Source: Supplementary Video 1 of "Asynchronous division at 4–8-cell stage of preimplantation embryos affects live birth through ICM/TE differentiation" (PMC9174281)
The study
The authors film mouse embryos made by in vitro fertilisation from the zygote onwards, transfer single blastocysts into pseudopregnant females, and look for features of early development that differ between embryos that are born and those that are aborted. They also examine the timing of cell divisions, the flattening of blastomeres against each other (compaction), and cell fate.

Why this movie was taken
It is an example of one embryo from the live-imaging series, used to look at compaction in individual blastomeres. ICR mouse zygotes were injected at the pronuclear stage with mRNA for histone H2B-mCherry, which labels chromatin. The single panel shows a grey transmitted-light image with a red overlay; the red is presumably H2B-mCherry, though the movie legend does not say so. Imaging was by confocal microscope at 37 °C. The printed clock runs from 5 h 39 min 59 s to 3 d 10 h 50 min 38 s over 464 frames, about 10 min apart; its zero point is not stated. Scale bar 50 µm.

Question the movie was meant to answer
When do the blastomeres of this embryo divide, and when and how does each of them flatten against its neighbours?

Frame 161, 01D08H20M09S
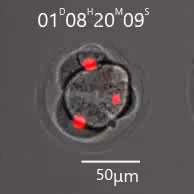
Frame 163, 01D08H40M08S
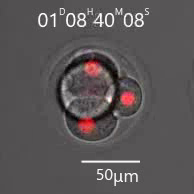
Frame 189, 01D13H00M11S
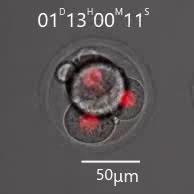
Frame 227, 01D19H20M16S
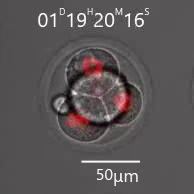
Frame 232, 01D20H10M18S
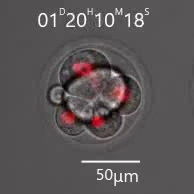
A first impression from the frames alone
The last four-cell blastomere to divide also looks like the smallest. In the frames the right-hand cell's exposed cap is roughly 37-38 µm tall at the four-cell stage. The lower cousin is about 43-44 µm, the upper one about 46 µm, and the overlying sister about 48 µm. A quarter of a 75 µm zygote would be a sphere of about 47 µm. If the cells are near-spherical, this blastomere holds perhaps half to two-thirds of an equal share. It then divides about five hours after the other three. Unequal second cleavage followed by cycle delay is an inference: a small cell might carry less maternal store, need longer to reach a mitotic threshold, or have been damaged. The notes report the late division but do not link it to size.

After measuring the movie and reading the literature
A small four-cell blastomere divided five hours late
In one mouse embryo, one of the four cells made by the second division had roughly 60% of an equal share of volume, and that cell (1 of 4) took about 17 hours to divide while the other three took about 12, but a single embryo cannot show that being small caused the delay.

This is one cell of four in one embryo, and no second movie exists to repeat it. Nothing here tests cause.

The embryo divides into two blastomeres of similar size. Mother A splits roughly evenly at frame 159. Mother B divides at 160-161 into a right-hand cell, B1, and a large cell, B2, lying over the middle.

The first reader thought B1 looked small. Circle fits give 40.5 ± 1.6 µm for B1 and 47.5, 49.7 and 50.4 µm for the others. With equal arcs and varied starting points, B1 has 0.60 ± 0.07 of its cousin A2's sphere volume, and under 0.8 in 10 of 10 frames. The obvious worry is that overlap or focus cuts B1 down. The embryo turns, and from frame 246 B1 lies exposed as a nearly full disc of the same size, about 39 by 42 µm in 5 of 5 frames. Some evidence is less tidy: the most lenient pairing of frames gives 0.85, and the daughters of B add up to only 88% of their mother's volume. These are spheres fitted to flat images.

B1 is also the late cell. Its nucleus is followed without a break to frame 263, while the others divide at 230, 234 and 235. Its four-cell stage lasts about 17.0 h against 11.8-12.5 h. The variation, 0.16-0.18, just passes the authors' 0.15 cut-off for an asynchronous embryo.

So both halves of the observation stand, and the smallness comes first. The link does not follow. The smallest of four cells is the slowest by luck one time in four. Among the other three, the smallest was the fastest. An abnormal B mitosis could give both features; none was seen, but the frames are too sparse and B2's chromatin too dim to exclude it. The authors propose random variation in cell-cycle gene expression.

The paper reports asynchrony and delayed compaction, but the text and figures I examined (1-4, 6, 7) do not report cell size. The nearest result is in human two-cell embryos, where the larger blastomere divided first in 57 of 83, although the degree of size difference did not predict delay. In mouse, too much cytoplasm per genome lengthened the cycle, which argues against a simple size effect.

What is left as new is one mouse four-cell example of a known tendency, and a cheap test: cell outlines against cycle length across the study's existing recordings.

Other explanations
1) Focus or overlap makes B1 look small. Against: about 40.5 µm from the side and again as a nearly full disc after rotation. A long axis hidden in both views, or an overlying B2 flattened towards the viewer and so overestimated, is not fully excluded. About 0.1.
2) Shared cause: an abnormal B mitosis made a small and slow cell. For: segregation errors are seen in this lab's ICR embryos (PMC6972754). Against: no separate lagging chromatin or micronucleus was seen beside B1 at frames 156-172, but frames are 10 min apart, compressed, B2's chromatin is too dim to follow, and a brightened red view saturated. Not excluded. About 0.35.
3) Random variation in cell-cycle gene expression, size incidental; the paper's own proposal for asynchrony. About 0.35.
4) Lineage mix-up. Against: continuous track, no condensation before about frame 258. Under 0.05.
5) Light dose or H2B load. B1's nucleus is brighter than its cousins' during much of the stage, but depth confounds this. Untestable.

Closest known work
Nearest: PMC11151110 (opened). 83 human two-cell embryos; larger blastomere divided first in 57, smaller first in 16, together in 10; no correlation between size difference and time difference. Same: the smaller cell divides later. Differs: human, two-cell stage, area as proxy, all live births. Left as new: one mouse example at the four-cell stage.
PMC12800424 (passages read): mouse DNA-to-cytoplasm ratio; a low ratio delays the second mitosis. Differs: whole-embryo manipulation; argues against small size alone slowing the cycle.
PMC8982894 (passages read): two-cell mouse blastomeres cut to four-cell size still divide; the passages read give no cycle lengths.
PMC6972754 (passages read): same lab and method, segregation errors; the passages read do not address blastomere size.
PMC5563281 (abstract only, not opened): Aurora kinase levels in one two-cell blastomere change division speed; a route to delay without size.

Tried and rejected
Cap height as diameter: understates partly hidden cells; replaced by circle fits. Inner edge of the dark rim: about 5 µm below the dark minimum at the two-cell stage, where the dark minimum matched the cousin cell better. Red intensity for unequal chromatin: depth and compression change it. Red-channel view of the B mitosis: includes the grey image and saturated, so uninformative about lagging chromatin. Eight-cell sizes as reference: overlapping outlines, the fit jumped from 38.0 to 42.1 µm. Whether B1's daughters are the late-compacting cells: frames 266-330 too overlapped to assign.

